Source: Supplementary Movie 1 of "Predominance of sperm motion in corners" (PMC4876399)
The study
The authors let bull sperm swim through narrow channels of different shapes and sizes, and image the channels head-on by confocal microscopy to map where sperm are in the cross-section.

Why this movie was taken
It is an example recording from a square channel, 100 µm on a side. Thawed bull semen was placed at the inlet of a 7.2 mm dead-end channel prefilled with viscous methyl cellulose buffer (by default nominally 20 mPa s, pH 7.5), with no flow, at room temperature. Live sperm are stained with SYBR14 (green); the grey bright-field image shows the channel walls. The view is along the channel axis, so sperm swim roughly normal to the image, through a focal plane about 13 µm thick, 20 µm inside the channel exit. Images were recorded every 500 ms; the movie is stated to play at 5x real time. No clock is printed. Scale bar 30 µm.

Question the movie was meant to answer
Where in the channel cross-section are the sperm as they swim through the imaged plane?

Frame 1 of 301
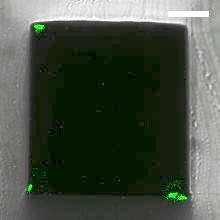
Bull sperm are swimming along a dead-end square channel, seen end-on. Each cell drives itself with a roughly 50 µm flagellum, powered by dynein motors sliding microtubules, and steers by the shape of its beat and by contact with surfaces. SYBR14 binds the packed DNA in the nucleus of membrane-intact cells, so only heads light up and the beating tails go unseen. With no flow, upstream turning cannot guide the cells, and the viscous methyl cellulose damps and reshapes the beat. At this scale inertia is negligible, so walls act on sperm through hydrodynamics and through direct contact of head and flagellum. Sperm near a flat surface are known to keep swimming along it; the experiment asks where that leaves them when walls meet at right angles.

Already, about four labelled heads lie within the thin imaged slice, all at or beside three of the four corners, two of them close together in one corner. The fourth corner, the mid-walls and the whole interior hold no clear head. The heads appear as short bars roughly along the neighbouring wall, probably flattened heads seen partly edge-on. This suggests corner guidance, but one instant cannot separate swimming cells from stuck ones, since SYBR14 reports membrane integrity rather than motility.

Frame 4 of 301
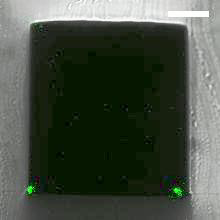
The sperm are passing through the imaged slice, with turnover inside 1.5 s at the stated 500 ms interval, so most of the corner heads seen earlier belonged to moving cells and were not stuck. In one upper corner, a head stays for three samples, then only faint residual signal remains. The lower corner on the same side empties, then a bright head appears there, probably a second cell following the same edge. In the opposite lower corner, two heads give way to one, then to an oblique head several micrometres out from the side wall, and then to a compact one.

That oblique posture may reflect the flattened head rolling or yawing with the beat while the cell stays near the floor. A head's stay of about a second would fit swimming slowed by viscosity and room temperature, although sampling is too sparse to link identities or show swimming direction. The interior and fourth corner still lack a clear head, supporting edge guidance.

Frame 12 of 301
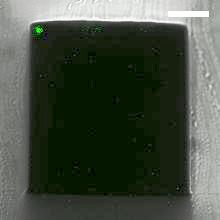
The swimming sperm clear the slice completely and then begin to refill it. After about 3.5 s no distinct labelled head remains anywhere, so none of the earlier corner cells was permanently stuck there; all were in transit. The lower corners empty one after the other. In the second, a head fades, another appears at the same edge within about half a second and is reduced to a faint trace by the next sample, probably a second cell on the same route. Crossing a 13 µm slice in under a second or so would fit speeds of tens of micrometres per second.

That head lies obliquely, roughly along the corner's bisector, so its flattened face probably rolls with the beat rather than staying flat against one wall.

A new head now enters an upper corner, while a faint signal beside the adjoining wall, well away from its corners, may be an out-of-focus sperm following a single surface. Arrivals look sporadic, but clear heads still favour corners.

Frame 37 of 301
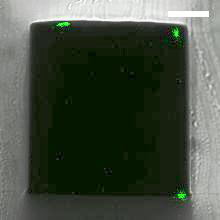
The sperm now show that one wall can guide a cell, and that a corner can stop a cell sliding along a wall. The faint signal on the top wall sharpens into a head roughly 50 µm from a corner, shifts up to 10 µm farther away and is gone within 2 s. Heads then pass through both lower corners and one upper corner, each for a second or two.

About 7 s in, another head appears flat against the same wall beside that upper corner. It is followed in every sample as it moves from about 12 to 23 µm from the corner in 5.5 s. At only 2 µm/s it is probably swimming feebly or partly held by the wall; its 11 µm bar is close to the length of a bull sperm head, so it lies crosswise. It may be the cell seen in that corner a second earlier, since walls need not deliver cells only toward corners.

In the last 2.5 s, a blurred SYBR14 signal about 9 µm from a side wall climbs from 30 to 8 µm below the top at 10–20 µm/s, sharpens, and stops in the upper corner. One wall probably guided this cell until a second blocked it. Another head takes the lower corner of that wall; the interior has no clear head.

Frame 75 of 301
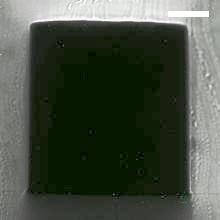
The sperm clear the slice, return along three corners, and only then fall into a real lull. The cell flat against the top wall speeds up to about 10 µm/s, still moving away from its corner, and loses focus 1.5 s in, so any hold by the wall was temporary. It may have turned to swim along the channel or peeled off. The two side-wall corner heads go within 1 s, apparently without sliding back along a wall.

After 2.5 s of emptiness, sharp SYBR14-labelled heads pass one after another through a lower corner, both upper corners and that lower corner again, between about 4 and 10.5 s into this 19 s interval, each for about 1–2 s. All four visits are at edges, which supports repeated use of the same routes by separate cells.

Then nothing appears anywhere for 8 s, until a trace shows in the other lower corner, probably a sperm at the edge of focus. With no flow, supply depends on the sperm's own swimming, and low numbers would make arrivals irregular. Emptiness during a lull adds little evidence that they avoid the interior.

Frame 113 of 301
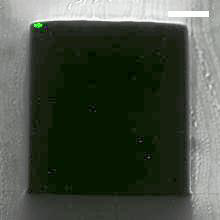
Sperm are trickling through again, mostly by corners, but one clearly follows a single side wall. The lower corner that held a trace receives a head within 1 s and, after it has cleared, a second at about 6.5 s; the opposite lower corner also receives two, at about 4 and 11.5 s. Separate cells reaching the same corners fits edges acting as repeated routes.

At about 8 s, a SYBR14 signal comes into focus halfway up a side wall, roughly 60 µm from the nearest corner. Its head, 5–10 µm from the surface, climbs about 15 µm in 1.5 s before blurring, so this sperm was travelling partly across the channel while held near one wall. It leaves focus more than 40 µm short of a corner.

One upper corner then receives a head, clears for nearly 4 s, and receives another that now lies along the top wall, about 5 µm from the side wall. In other work, the beating flagellum tends to press sperm against walls; here, two walls probably limit sideways escape while leaving the cell free to swim along their junction. No clear head crosses the interior.

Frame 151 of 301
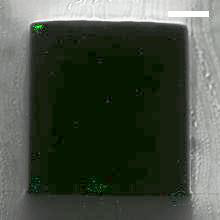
The sperm keep arriving singly or in pairs, mostly at three corners, while one slides across the floor. The upper-corner head leaves within 1 s, and after about 1.5 s a different sperm takes its place, so no slow transit is needed. Sharp heads then use the other upper corner and, three times, the lower corner below the first.

In the other upper corner, a seated head is joined by a blurred SYBR14 signal 15–20 µm in from both walls. A sharp head follows at 12–13 µm from each wall and ends about 10 µm off both a second later, its bar tilting differently in every sample. This is probably one cell closing on the corner while its flattened head rolls or yaws, although the first cell could have backed away.

Near the end, a head comes into focus close to the floor about 31 µm from a lower corner and moves away from it, to 42 and then roughly 50 µm, before blurring near mid-floor. At about 20 µm/s, this sperm is swimming largely across the channel under the guidance of one wall. The first upper corner also has a new cell, and only weak signals lie in the lower corners. The interior still has no clear head.

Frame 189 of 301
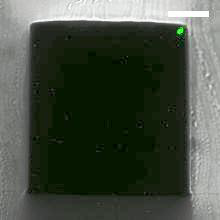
The sperm arrive more often over these 19 s, with sharp heads in all four corners and one cell clearly on a single wall. Both lower corners hold heads together at about 1.5 s. At 3 s, a weak SYBR14 signal lies along the top wall about 19 µm from a corner; over 1.5 s it shifts to 8 µm and sharpens into a head there, so this cell probably drifted along one wall until the second stopped it. It stays, or is replaced, for about 3 s. By 6.5 s the lower corner beneath also holds a head, and each of the four corners later receives at least one more, making repeated use of the same edges by separate cells likely.

Between these arrivals, a head lies obliquely near the middle of the top wall, about 55 µm from a corner and within roughly 10 µm of the surface. It keeps its place for about 2 s but its tilt reverses within 0.5 s, as rolling or yawing of a flattened head would produce, while one wall guides the cell.

The current head sits about 5 µm from both walls of the other upper corner. Its compact outline suggests a cell pointing along the channel. The interior still holds no clear head despite the busier traffic.

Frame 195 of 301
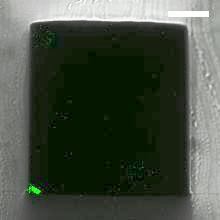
A sperm is swimming into the slice along a lower corner edge, and this time its approach is visible. The previous upper-corner cell leaves within 0.5 s. A weak SYBR14 signal then builds in the lower corner diagonally opposite, lasts for two samples, and becomes a sharp head by the end of the 3 s. If this is one cell, it was already at the edge for about a second before coming into focus, so it followed the corner instead of striking it from the interior. Its side of approach remains unknown.

The head, roughly 10 µm long, lies across the corner's bisector, bridging side wall and floor; earlier heads here lay along the bisector, which again fits rolling.

A diffuse signal also appears near the upper corner of the same side wall, probably another sperm out of focus. A fainter one, about 17 µm above the floor and far from both side walls, could be a cell off the surfaces, but is too weak to count as an interior swimmer.

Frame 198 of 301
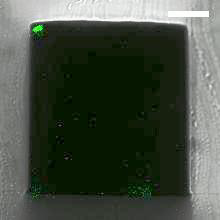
Two sperm are using separate edges of the same side wall, one leaving as the other comes into focus. The lower-corner head stays sharp for about a second, turning from a bar bridging both walls to a compact shape, as rolling or pitching with the beat could do, and only faint signal remains at 1.5 s. In the upper corner, diffuse SYBR14 signal draws in from about 10 µm off each wall and sharpens into a head, which ends 5–6 µm from both. The cell is probably still settling into the corner as it swims through.

A third sperm is probably approaching focus along the floor. Its diffuse signal is clear only in the last 0.5 s, within about 5 µm of the floor and 35–40 µm from the opposite side wall, where it brightens. The fainter patches higher up in the first 0.5 s barely exceed background, so a descent from the interior onto the floor is possible but not established; the cell could equally have been following the floor before it entered the slice. The interior still has no sharp head.

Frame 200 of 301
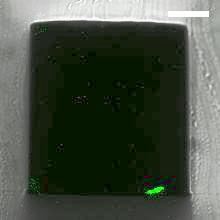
A sperm has come into focus while gliding along the floor, which confirms that the diffuse signal there was a real cell, though not where it joined this surface. Over the last second its SYBR14 signal stays about 3 µm above the floor and shifts roughly 10 µm toward the nearer corner, sharpening into a head about 25 µm from the side wall. This is sideways drift along one wall: the floor limits movement in one direction but leaves the cell free to slide until a second wall blocks it. Whether it reaches the corner is not yet known.

The head lies nearly parallel to the floor, so the cell is probably swimming partly across the channel. Its bar, about 14 µm long, exceeds a bull sperm head, probably because movement smears it.

The upper-corner sperm blurs within 0.5 s and leaves only a trace by 1 s, so it was passing through. Weak signal in the lower corner below may be residual or another out-of-focus cell.

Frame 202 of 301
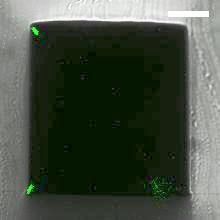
The sperm on the floor blurs before it reaches the second wall, so its sideways drift does not end in corner capture here. Its head swings from nearly parallel to steeply tilted to the floor within 0.5 s while advancing only 2–3 µm toward the corner, then blurs by 1 s, still about 20 µm from the side wall. That fits the flattened head rolling, or the cell turning to swim more along the channel, perhaps as the floor redirects it; the unseen tail leaves this open, and broad SYBR14 signal remaining in place shows that the cell is out of focus and perhaps not far from the slice.

Meanwhile, sperm come into focus at both edges of the opposite side wall. Weak SYBR14 signals there strengthen over two samples into sharp heads within about 5 µm of the walls, both lying along their corner's bisector. The lower signal was therefore probably an approaching cell rather than residue. The upper head is probably a follower, though the earlier cell moving back into focus cannot be excluded.

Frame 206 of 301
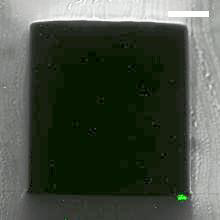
A sperm drifting along the floor has probably been stopped by the side wall, showing how a corner can gather cells. Its blurred SYBR14 signal lies about 20 µm from the wall, smears toward 12 µm, then appears at 8 µm, all within 1 s, before it slows abruptly and sharpens into a head 5–6 µm from the wall, at floor level. Taken with the earlier glide, the sequence suggests floor to corner in about 4 s, although the cell was out of focus during the fastest step and a second cell coming into focus cannot be excluded. The sperm probably swam largely across the channel, so it stayed near the slice. The second wall blocks that sideways motion, leaving the edge as its easiest path, though swimming along it is not yet seen.

On the opposite side wall, the upper-corner sperm leaves within 0.5 s. The lower one remains for about a second, blurs and is gone by 2 s, an ordinary transit.

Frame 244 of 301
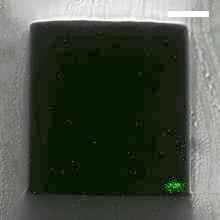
The sperm that had been stopped by the side wall stays in its corner for about another second, dims in place and is gone by 1.5 s. It never slides back along the floor, so it most likely swam off along the edge, although the departure itself is out of focus.

Traffic over these 19 s then comes in bursts separated by gaps of 3–4 s with no signal at all, and every sharp SYBR14-labelled head is at or near a corner. One upper corner receives two heads in quick succession while the other receives one; that second corner is used again at about 8.5 s, the lower corner opposite it at 11 s, and an upper corner together with the vacated lower corner at about 17 s. Each visit lasts roughly 1–2 s, as expected of cells passing through. All four edges are thus in use by what must be several separate sperm.

Now a broader signal appears beside that lower corner, about 10 µm from the side wall and 6 µm above the floor, within a second of the previous head fading there. It is probably a follower just outside focus and not yet seated in the edge. The interior remains without a clear head.

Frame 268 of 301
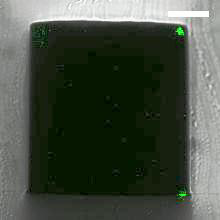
The sperm return to busier traffic, and every clear head in these 12 s lies in or beside a corner, with all four used. The diffuse SYBR14 signal by the lower corner sharpens within 0.5 s into a head low on the floor, which by 1 s stands upright against the side wall about 5 µm away and by 1.5 s has blurred. This is probably one cell settling from 10 µm out into the edge, its flattened head turning as it meets the second wall.

The same corner then passes more cells: a head flat on the floor and then compact at 2.5–4 s, another about 4 µm from the wall at 5.5–6.5 s, and, after 3 s without a head, the one now lying flat on its floor. At least three separate sperm probably took this edge within 12 s. The opposite lower corner holds a head at about 6 s and, after a faint gap, another for 1.5 s, so two cells are likely there.

The current lower-corner cell shares its side wall with a sharp upper-corner head, while a diffuse signal in the other upper corner is probably an out-of-focus sperm. Even with three edges occupied at once, no clear head crosses the interior.

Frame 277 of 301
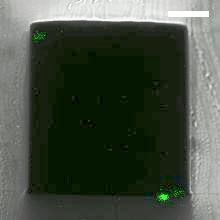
A sperm is following the floor without being seated in the corner, so a single surface again suffices to guide it. After both earlier heads on this side wall fade within 0.5 s and leave by 1.5 s, a new diffuse SYBR14 signal appears at 3 s near the floor, about 18 µm from the side wall. It broadens, then becomes a sharp head at 4.5 s with little net shift toward the corner. Unlike the earlier drifting cell, this one is probably swimming mainly along the channel. A grainier signal about 8 µm from the wall may be a second, out-of-focus sperm beside it, although motion smear or residue is possible.

In the diagonally opposite upper corner, the diffuse signal sharpens into a head at 1 s, dims at 1.5 s, then is sharp and flat against the top wall at 2–2.5 s before vanishing within 0.5 s. Two cells in close succession would explain this, or one that lingered while its head wobbled. Renewed signal there, after the corner clears, suggests yet another sperm on that edge. The interior still has no clear head.

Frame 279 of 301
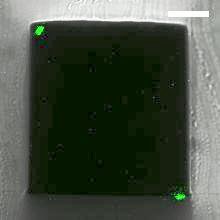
Two sperm now share the floor near one corner, and at least one is seated closer to the edge than before. At 0.5 s, a diffuse SYBR14 signal about 14 µm from the side wall lies beside a sharper head about 8 µm from it; by 1 s one bright head remains, about 7 µm from the wall and flat on the floor. The simplest reading is that the grainy neighbour came into focus while the floor swimmer blurred and left, but the floor swimmer could instead have slid toward the wall at about 20 µm/s. The two persisting signals make my smear or residue alternative less likely, and that cell may not have been swimming mainly along the channel.

In the diagonally opposite upper corner, another sperm settles as it enters focus: its diffuse signal moves from about 9 to 5 µm below the top wall and sharpens into a head across the corner's bisector. Both cells thus end in corners, while the interior has no clear head.

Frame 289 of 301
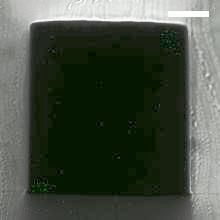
Both corner sperm drop out of focus without sliding away from their corners, and the other two corners then start to receive cells. In the upper corner, the sharp head is reduced to faint residue in the same place within 1 s. The floor cell lasts slightly longer: its SYBR14 signal dims about 5 µm from the side wall at 1 s and blurs at 1.5 s without sliding back along the floor. Losing focus in place is what swimming along the channel would produce, so this cell was probably held sideways by two walls but free to advance along their junction.

No head is visible between 2 and 3.5 s. A trace in the opposite lower corner at 4 s then strengthens into a diffuse signal about 8 µm from the side wall, probably an approaching sperm. Another diffuse signal lies in the diagonally opposite upper corner, 12–14 µm from both walls, perhaps a cell not yet seated there or one spread by blur. Neither is in focus, and the interior remains without a clear head.

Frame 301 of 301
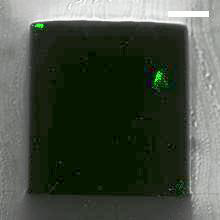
A sperm has left the surfaces, or never joined one: the first clear head in the interior lies about 21 µm from a side wall and 40 µm below the top. In the preceding 1.5 s, SYBR14 signal at nearly the same height lay about 13, 12 and then 16 µm from that wall, strengthening in every sample. One cell moving inward at roughly 10 µm/s while coming into focus is therefore the simplest reading. It was never seen against the wall, so it may have left it outside the slice, perhaps as its heading or beat changed, or have been crossing open fluid already. Surface guidance is strong but escapable or incomplete.

Corners still carry most traffic, with all four holding sharp heads within 6 s. The lower-corner cell draws in from about 8 to 2–3 µm from the side wall over 3 s, then leaves, as if settling while advancing. The opposite lower corner passes another cell, and one upper corner receives two in succession. Overall, sperm mostly travel along edges, sometimes along single walls, and rarely through open fluid.

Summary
Bull sperm propel themselves with a dynein-driven flagellum through viscous, still fluid, where inertia is negligible and nearby walls redirect them by hydrodynamics and contact. SYBR14 shows only the heads of membrane-intact cells; tails are unseen. At 0 s about four heads lay at three corners; by 4.5–5 s the slice was empty, so these cells were in transit and not permanently stuck. Over 150 s, sperm arrived singly or in small groups, with gaps of 2–8 s (longest 29–36.5 s) and busier traffic near 75–103 s and after 120 s. All four corners were used repeatedly, most visits lasting one to a few samples. Some cells followed one wall, at about 6–7.5, 12.5–19.5, 44.5–46, 74–75, 84–86, 98–102 and 137–138 s. Several slid along a wall into a corner, others away from one. At 150 s the only clear interior head appeared. Surfaces therefore probably capture sperm, and corners limit sideways escape while leaving the edge open.

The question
Sperm were mostly in the four corners, sometimes along a single wall, and almost never in the interior. The movie answers this clearly. Counting each sharp head in each frame, 177 of 204 (87%) lay within 15 µm of two walls, a region covering about 6% of the cross-section; 26 lay along one wall and one in the interior. Frames 1, 113, 198 and 268 show corner heads; the empty slice in frames 10–11 and repeated later arrivals show turnover. Frames 14–15, 26–39, 91–92, 149–150, 171–172 and 277 show heads on single walls; frame 301 shows the exception, about 21 µm from a side wall. The proportions per cell are less certain: identities are unclear at 500 ms sampling, slow cells are counted in more frames, and this is one plane near the exit of one channel. Distances use the scale bar, by which this nominally 100 µm channel measures about 115 by 125 µm. Human sperm also concentrate in the corners of rectangular channels (PMC7299960).

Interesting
Corners may fill in two steps, wall first and edge second. Frames 32–37 show signal moving from 30 to 8 µm from an upper corner along a side wall, frames 157–160 a similar shift along the top wall, and frames 198–206 floor to corner in 4 s. Confidence is moderate. Traffic also runs the other way: single cells moved away from corners along a wall in frames 26–39 and 149–151. Fast three-dimensional tracking along the channel could measure how often each step occurs.

Surface guidance may be escapable. In frames 298–301, signal shifted from about 12–13 to 21 µm from a side wall while strengthening, perhaps after a change in beat or heading. Confidence is moderate that this was one cell, and low that it had left that wall. High-speed imaging with tails labelled, with and without hyperactivating drugs, could test whether beat changes trigger departure.

Heads lay along the corner bisector, across it or flat against a wall, and some changed tilt within 0.5 s (frames 123–125, 171–172, 200–201). Sperm may keep rolling or yawing while guided by walls. Confidence is high for varied posture and low for rolling, which higher viscosity suppresses in bovine sperm (PMC8387022); near-surface bull sperm can also swim with the head aligned to the wall (PMC4667638). Imaging head orientation above 100 frames per second at different viscosities would test this.

